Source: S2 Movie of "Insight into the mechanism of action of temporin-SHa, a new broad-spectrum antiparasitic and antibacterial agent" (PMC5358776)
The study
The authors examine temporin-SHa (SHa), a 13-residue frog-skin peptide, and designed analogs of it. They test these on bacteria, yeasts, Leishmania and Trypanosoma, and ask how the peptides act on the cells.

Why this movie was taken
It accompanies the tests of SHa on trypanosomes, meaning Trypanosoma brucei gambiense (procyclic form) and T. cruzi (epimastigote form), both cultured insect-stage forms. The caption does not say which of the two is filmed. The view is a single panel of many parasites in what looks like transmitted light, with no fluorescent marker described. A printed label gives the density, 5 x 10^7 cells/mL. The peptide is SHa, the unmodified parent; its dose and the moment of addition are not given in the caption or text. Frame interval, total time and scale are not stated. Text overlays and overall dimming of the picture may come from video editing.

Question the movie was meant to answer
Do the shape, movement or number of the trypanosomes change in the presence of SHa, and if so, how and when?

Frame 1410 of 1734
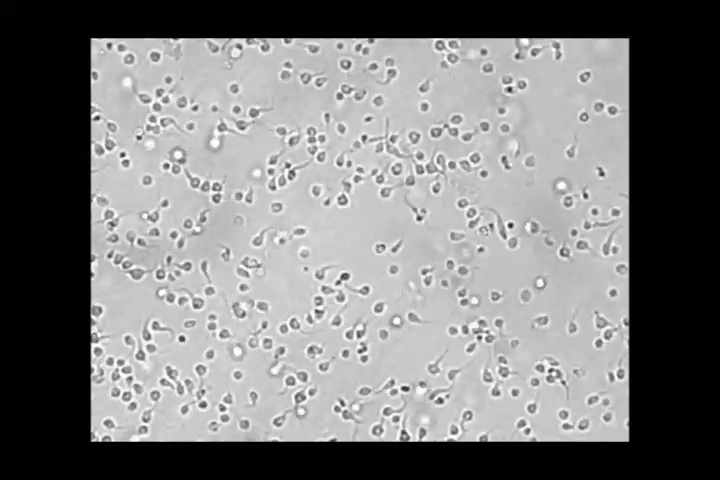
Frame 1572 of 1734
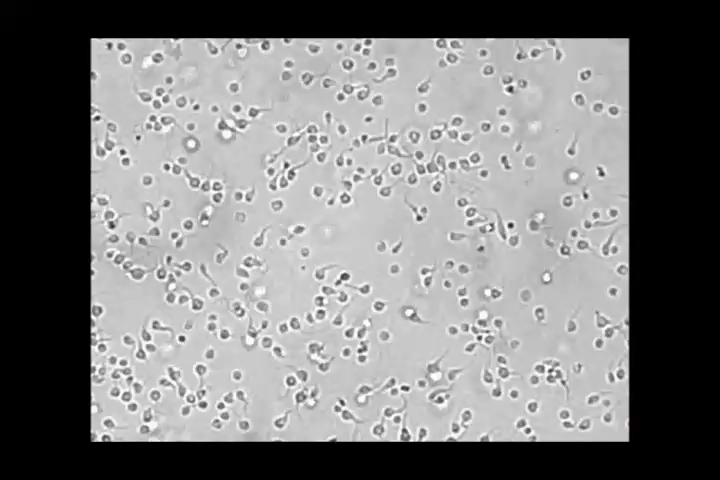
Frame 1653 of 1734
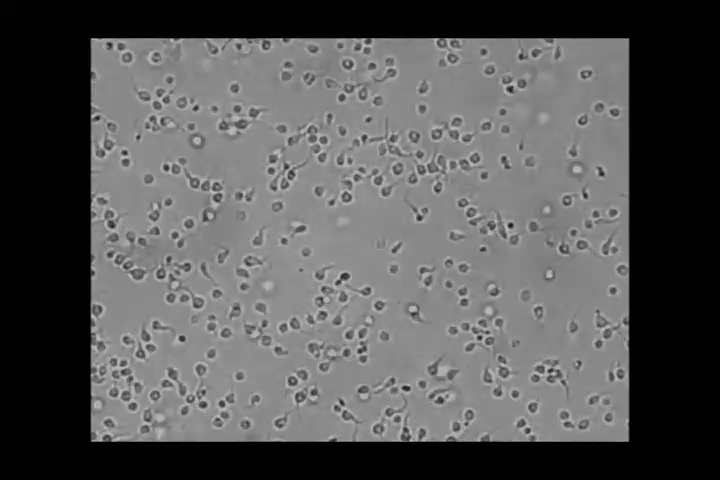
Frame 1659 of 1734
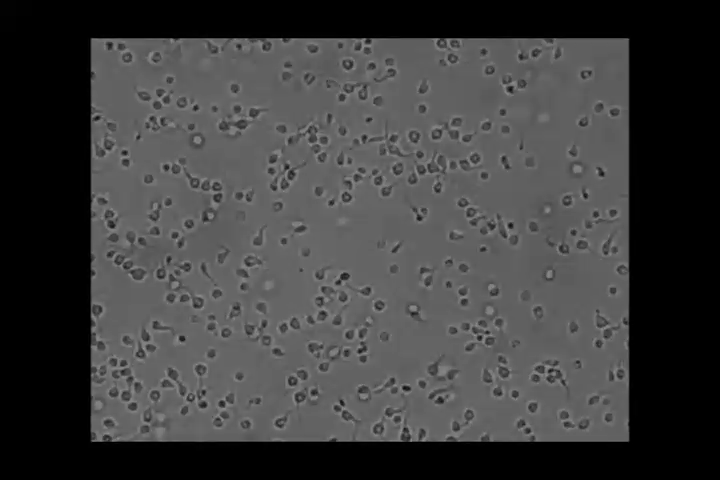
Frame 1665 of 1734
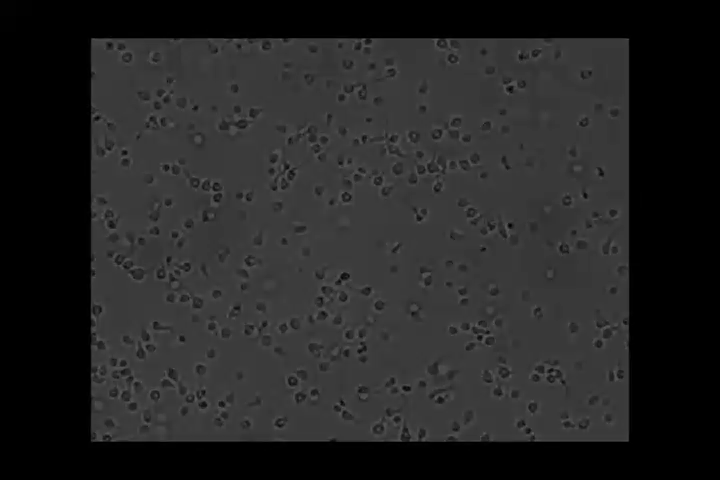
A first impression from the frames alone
A fully rounded parasite still swims a loop and heads against the drift. Seen: among fixed neighbours, this rounded cell leaves, turns beside a tailed cell and returns, moving across or against the shared drift of the out-of-focus bodies. Some cells that are still spindle-shaped stay motionless in the same frames. Known: beating needs ATP and reasonable ion balance. Inference: loss of the spindle shape and arrest of the flagellum are separable effects of SHa. Rounding may be a regulated or cytoskeletal response that comes before lethal energy loss, so it should not be scored as death.

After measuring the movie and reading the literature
One rounded parasite still moves, perhaps on a tether
About 15 minutes after a frog-skin peptide is added, one Trypanosoma cruzi cell out of roughly 300 followed, already shrunk to a teardrop, still sweeps round in a way drift cannot explain, and it appears to swing about a fixed point rather than swim freely.

What is missing comes first. There is no dye, energy signal or regrowth, the flagellar beat cannot be resolved, and the main case is one cell.

The movie's titles name T. cruzi, a no-peptide control, then 50 uM temporin-SHa. Control cells are spindles of about 25 px that beat across the field. By 15 min most objects are discs or teardrops of about 11 px and almost none moves: 319 tracked objects have a median span of 2.8 px.

One is a real exception. It is followed without a break from frame 1402 to 1645, stays about 12 x 8.5 px, and covers 77 px while its neighbours shift less than 3 px. The background drifts steadily north-east; the cell travels as far against it as with it and twice as far across it. That excludes a change of cell, passive carriage and a spindle seen end-on. The clip follows a fading 15 min label and its drift is 43 times slower than in the time-lapse, so it is near real time.

Swimming is probably the wrong word. The pointed end aims at one spot beside a stationary disc throughout (mean cosine 0.976; 0.53-0.88 when axes are shifted in time), and the body moves mostly sideways to its tail. This suggests a cell held by its flagellar end and swung by residual beating. Against that, the distance to the spot varies from 8 to 25 px, no tether is visible, and an earlier form of the test was weaker. T. cruzi epimastigotes are known to be held by stretchable membrane tubes and to rotate about a pivot, so the movement would be ordinary for the species.

The wider claim, that shape loss and arrest are separable, is only partly supported. The collapsed mover is 1 clear and 1 weak case of 319. The opposite case, a motionless spindle, shrinks to about one clear cell among eight viewed. Nearly all cells show both changes together, as ordinary spread in killing time predicts. The paper's Figs 5F and 7D show only partial permeabilisation and depolarisation of T. cruzi by SHa, which allows survivors. A regulated cause of rounding is untested. S1, with Leishmania, has no such mover, but the tracker could miss one.

The paper does not describe this beyond pointing to the movie; drug-rounded T. cruzi are known. It is a small caution about scoring rounded cells as dead, from one good cell.

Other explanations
1. Free swimming loop, as first read. For: the path nearly closes and starts again; distance to the spot is not constant. Against: the tail leads in only 9% of the path and points to one spot; trypanosomatids normally swim flagellum first (established knowledge). About 0.25.
2. Passive drift, eddy or Brownian motion. Against: equal path with and against drift, neighbours shift less than 3 px, a nearby body drifts straight. A passive tethered body should lie north-east of its anchor; this one is always west of it (inference). About 0.05.
3. Body moved by the touching tailed neighbour. For: they are close near frame 1507. Against: the fastest movement, frames 1516-1546, comes after they part, and the neighbour's body shifts less than 3 px. About 0.05.
4. Several cells or an end-on spindle. Excluded by continuous track and constant compact size. Below 0.02.
5. As the cause of rounding: a regulated or cytoskeletal programme before energy loss. Untested; swelling or cortical damage from a membrane-lytic peptide is simpler. About 0.1.

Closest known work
Nearest: PMC10032539 (opened by keyword). T. cruzi epimastigotes anchored by extensible membrane nanotubules from the flagellum resume beating when flow stops and rotate about a pivot. Same: species, stage, anchored end, stretchable link, rotation. Differs: no peptide, and the passages read describe no rounding. PMC4252066 (opened by keyword): protease inhibitors make epimastigotes round and swollen; viability scored by motility plus Trypan blue; over 24-96 h; no motile round cells in the passages read. PMC12139317 (opened by keyword): frog peptide on epimastigotes, blebbing and flagellar detachment by SEM at 4 h; no live motility in passages read. PMC10128032 (not opened, abstract only): intracellular amastigotes keep a beating flagellum; a normal stage. PMC5358776 (source, opened). Left as new: one SHa-treated, shape-collapsed cell that still moves at about 15 min; nothing in the ten searches reported that.

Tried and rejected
Axis sign from skewness with a threshold used only 21 frames and gave cosine 0.80; replaced by continuity over all sampled frames, 0.976. Raw skewness-signed direction against velocity gave no clear bias either (mean cosine -0.21). First bright-body threshold found no tracks; a lower one did. Other large-span tracks viewed include three out-of-focus drifting bodies and small drift-carried cells, not swimmers. The strict-survival tracker loses the mover itself, so its negative in S1 is weak; in the control it keeps 79 of 340 starts because cells beat and overlap, but the projection shows beating cells across the field. Rigid tether rejected (circle fit 3.1 px rms; distance 8-25 px). Counting 24 motionless spindles rejected after viewing 8 of them.

